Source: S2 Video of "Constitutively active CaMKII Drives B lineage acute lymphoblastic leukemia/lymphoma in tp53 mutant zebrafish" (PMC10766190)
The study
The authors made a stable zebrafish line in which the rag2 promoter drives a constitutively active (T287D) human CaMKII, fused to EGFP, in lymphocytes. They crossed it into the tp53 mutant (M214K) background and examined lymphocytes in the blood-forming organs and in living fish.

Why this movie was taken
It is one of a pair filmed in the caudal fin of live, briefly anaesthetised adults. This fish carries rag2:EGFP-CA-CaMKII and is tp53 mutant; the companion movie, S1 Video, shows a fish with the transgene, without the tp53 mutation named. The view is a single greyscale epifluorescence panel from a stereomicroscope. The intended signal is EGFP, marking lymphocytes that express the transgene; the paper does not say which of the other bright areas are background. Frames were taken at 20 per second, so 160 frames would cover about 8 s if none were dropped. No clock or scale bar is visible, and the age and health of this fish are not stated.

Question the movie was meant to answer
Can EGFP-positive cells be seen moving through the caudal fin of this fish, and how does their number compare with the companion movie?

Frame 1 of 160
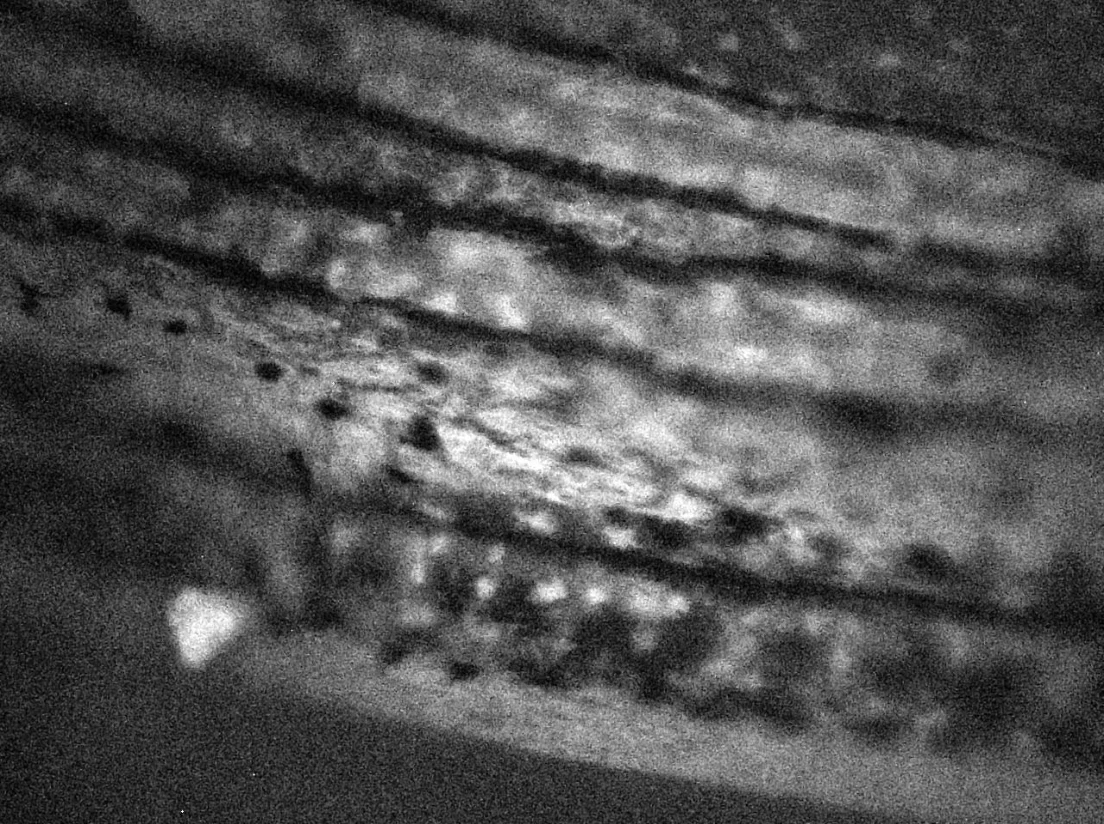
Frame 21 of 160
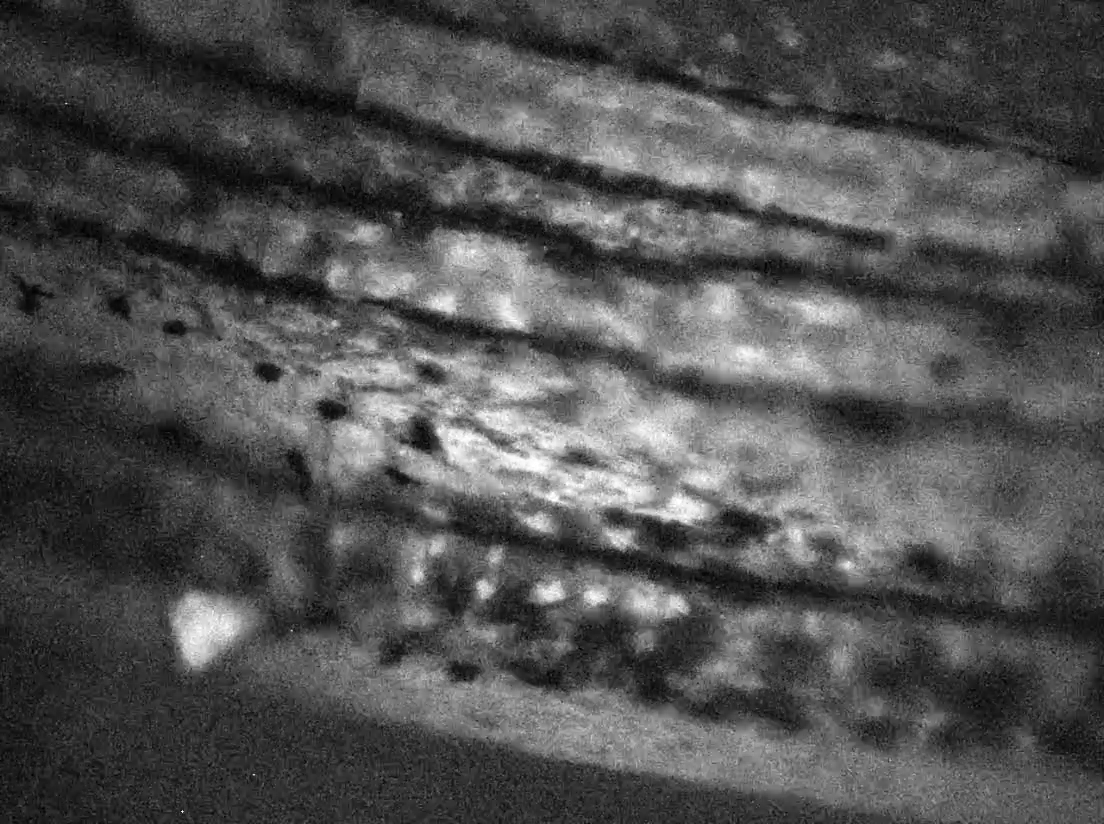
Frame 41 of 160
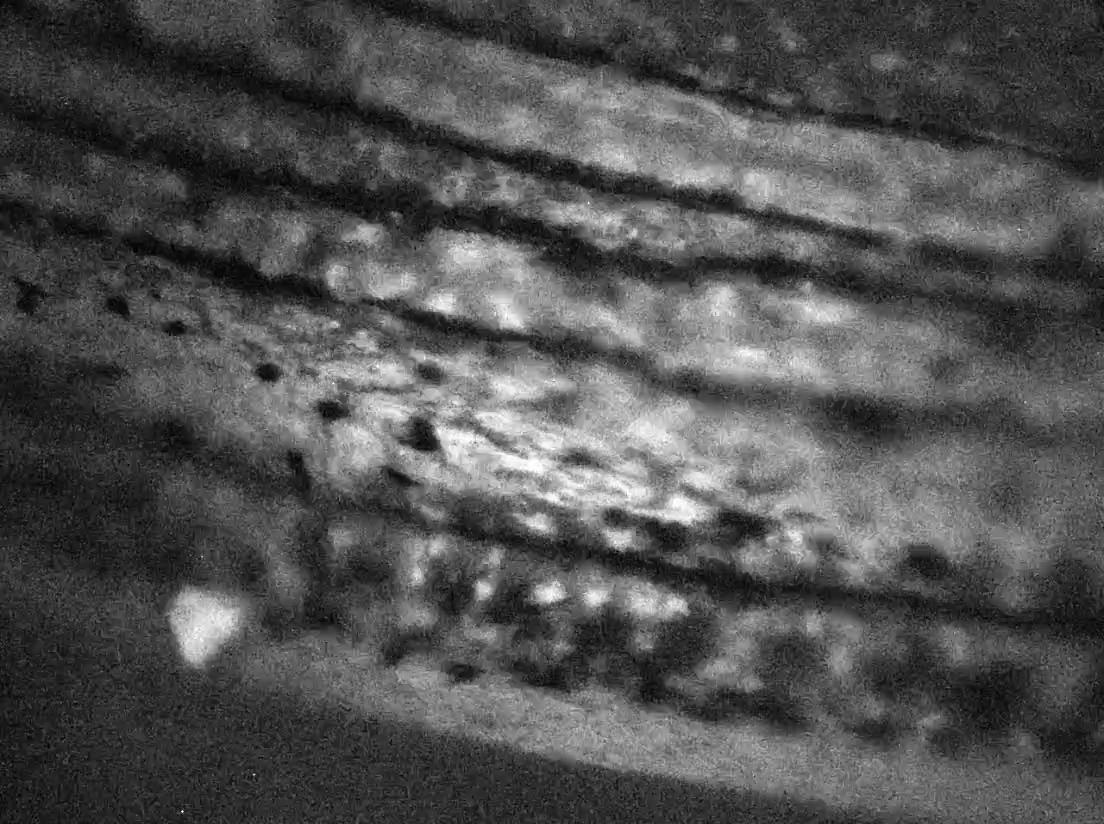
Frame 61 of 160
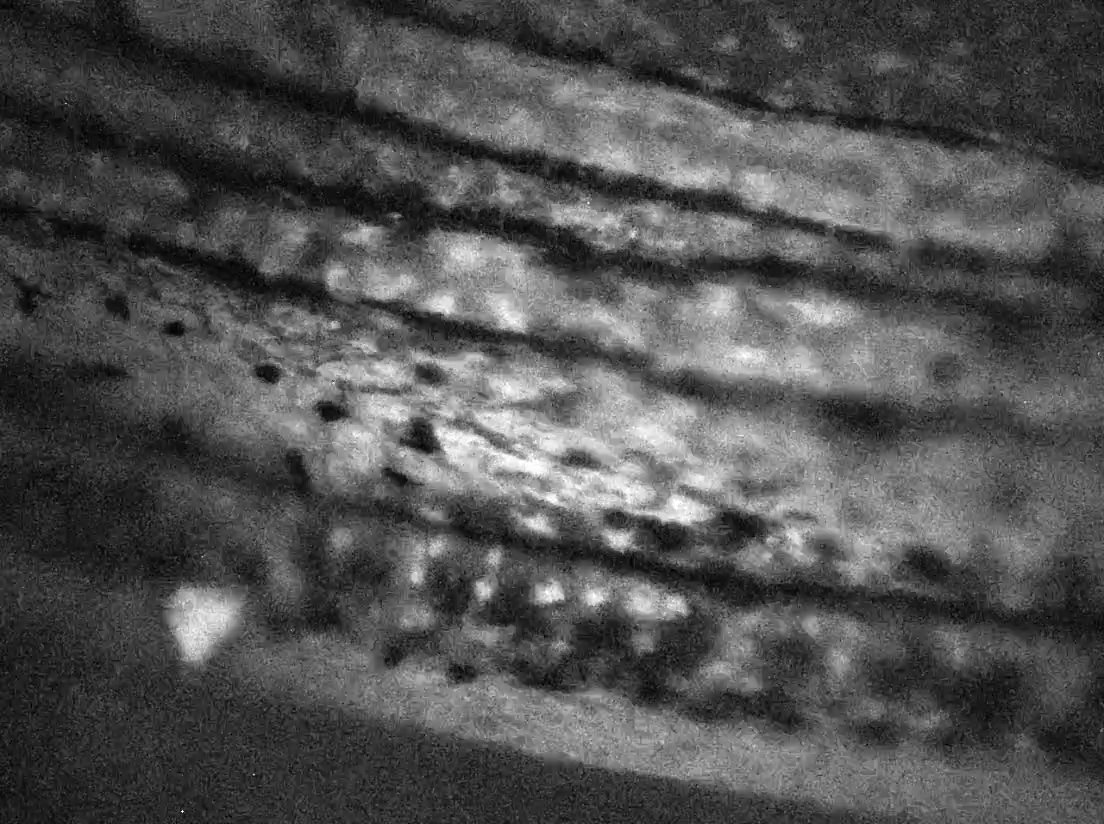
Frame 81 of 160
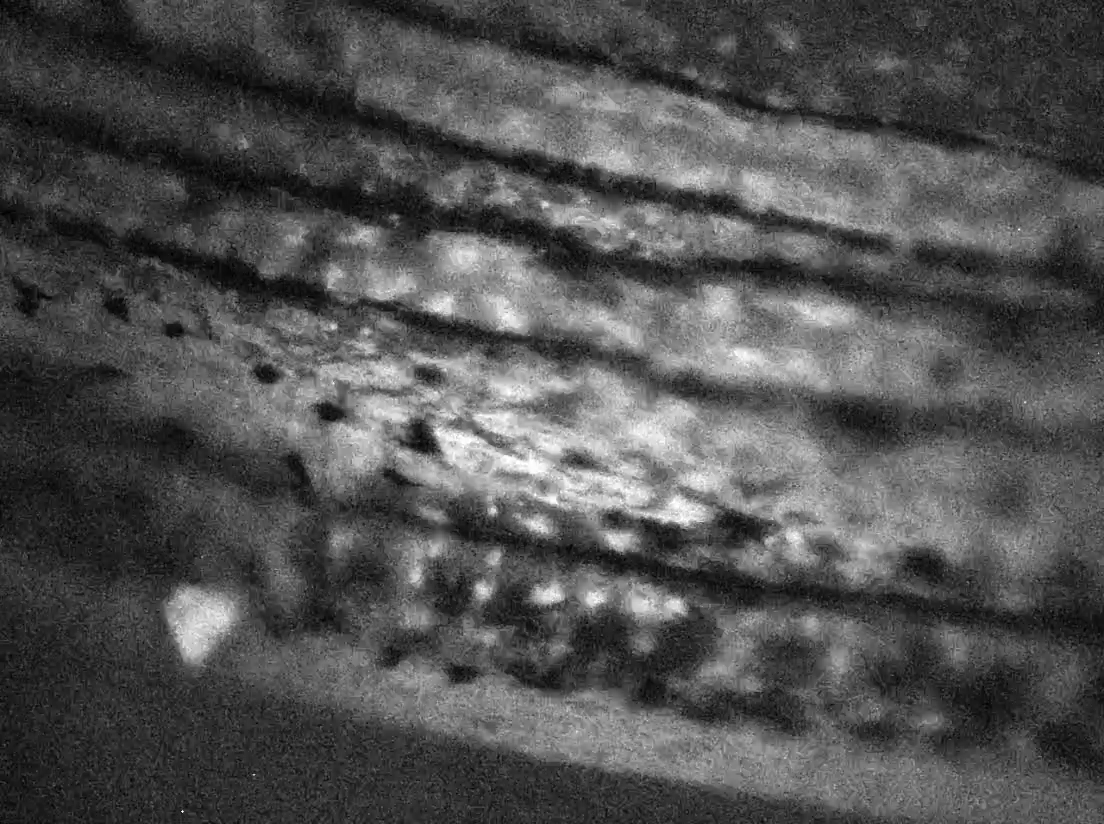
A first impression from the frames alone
Abundant EGFP-bright cells circulate in several fin vessels at once. The frames show small bright bodies advancing along ray-margin vessels throughout, about eight tracked at a time and about 20 passages at one cross-section per vessel. In the companion movie about 0.5 are in view at a time, with five to eight in 199 frames. The rag2 promoter is normally most active in immature lymphocytes, so this much labelled traffic in adult peripheral blood suggests an enlarged or immature circulating pool. A link to weakened tp53-dependent removal of damaged cells is inference. This field includes more vessels, cells stay in view longer here because they move more slowly, and there is one fish per genotype.

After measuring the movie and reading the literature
More glowing lymphocytes in mutant fish's fin vessels
In one p53-mutant fish, glowing cells taken to be immature lymphocytes stream through several tail-fin vessels at once and are about ten times commoner in view than in the one companion fish, as the paper itself says in words, but slower movement and more vessels in the picture account for much of the gap, and more cells passing per vessel is not shown.

A fish with leukaemia-like disease should carry labelled blasts in its blood, and this movie was taken to show that. The tests that would settle it are missing: there is one fish per group, no transgene-negative fish, no tp53-mutant-only fish and no blood cytometry, and my attempt to measure bulk blood speed failed in this movie.

What is seen is clear. After removing drift and fixed glow, small bright bodies run along five lines beside the fin rays; 70 of 70 track fragments go left to right. On average 7.1 are in view over 160 frames, against 0.15 false detections. The companion shows 0.66 over 199 frames, and 0.56 when given this movie's noise. The first reader's in-view figures are sound.

The passage figure is not. Twenty passages in 160 frames is the sum over all five lines at the best cross-section, and single lines carry two to six. The companion has 5 in 199 frames, a minimum, because the tracker missed its lower line, where cells run the other way. Whole-field traffic is 5.0 times higher (95% interval 1.8-17), or roughly three to four if every companion cell seen by eye is counted. Per active line the ratio is 0.8 to 2.0 and every interval includes equality. That goes against the simple reading. Cells here also move at 3.0 half-resolution pixels per frame against 10.7, so they stay in view longer.

Cells per length of vessel are about four to eight times higher, slightly overstated because two companion corridors overlap. This equals concentration only if cells travel with the blood and vessel bores match, which is untested. Slow flow alone should lower passages per line; they are not clearly lowered, but the intervals are wide. I therefore put an enlarged labelled pool in this one fish at 0.65, leaning on the paper's marrow and spleen data.

Lymphoblast identity is inferred from the paper: EGFP+ marrow cells lie mainly in the lymphocyte gate and express rag and B-cell genes, and EGFP+ lymphocytes about double in double mutants. Kidney and spleen lymphocytes also rise. Whether tp53 loss spares damaged cells is not tested here.

The finding is not new. The source states that circulating EGFP-CA-CaMKII lymphoblasts were increased in double mutants and cites these two movies. Labelled lymphoblasts in blood are also reported in hMYC zebrafish pre-B leukaemia. What remains is a caution: the visual contrast overstates the difference in traffic per vessel. The slower speed is the one point not found in the passages read, and is probably an individual or imaging difference.

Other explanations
(1) Viewing and flow effect: slower flow (anaesthesia, ill fish, other fin position) plus five active lines versus one to three make the in-view excess without more labelled cells per blood volume. For: 2.97 versus 10.7 px/frame; per-line passage ratio 0.8-2.0 including 1. Against: at equal concentration and bore slower flow should lower passages per line below 1, but the CIs reach 0.30-0.72, so this is weak evidence. As the whole explanation: 0.25. (2) Labelled cells slowed by wall contact while blood moves faster, so locally enriched: untested, since masked texture gave no consistent S2 speed. 0.12 as main cause. (3) Autofluorescent non-lymphoid cells: no transgene-negative movie; against, EGFP+ marrow cells are mostly in the lymphoid gate. 0.08. (4) Detection or display difference, S1 being dimmer: against, S1 is less noisy and noise-matched S1 still gives 0.56 per frame. 0.03; focus differences are not excluded. These rivals can overlap.

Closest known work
Nearest: PMC10766190 (source; text passages and Figs 2-5 opened): same finding, in words, with these two movies as evidence. It leaves out counts and flow correction; what is left as new is only the caution that speed and field size inflate the contrast. PMC6365377 (passages opened): zebrafish hMYC pre-B ALL with GFP-low lymphoblasts in blood, marrow and spleen by flow cytometry; same kind of labelled leukaemic blood, different oncogene and reporter, no fin movie in passages read. PMC3399386 (review, passages opened): rag2-driven fluorescent T-ALL disseminating, and blood cells counted in circulation of live adult fish by in vivo flow cytometry; T lineage. PMC7170496 (opened for blood terms): only a reference-list hit. PMC9162918 (opened): no match.

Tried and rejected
Automatic passages by sheared kymograph: the reversed-direction control often found peaks too (0-2 per position), so used only as a rough range. Tracking: missed the leftward S1 line, so S1 passages are a minimum. Bulk blood speed from texture: unmasked correlation matched bright-cell speeds, but bright cells contribute to it; with them masked, S2 shifts scattered from 2 to 30 px/frame while S1 M gave 8-12; not used. Dark-only flow maps to find vessels without bright cells: weak and possibly contaminated by bright-cell subtraction, so S1's true vessel number is unknown. Magnification from cell width: 4.2 versus 5.0 half-px, about 1.2, confounded by focus; a 1-2 range was carried.

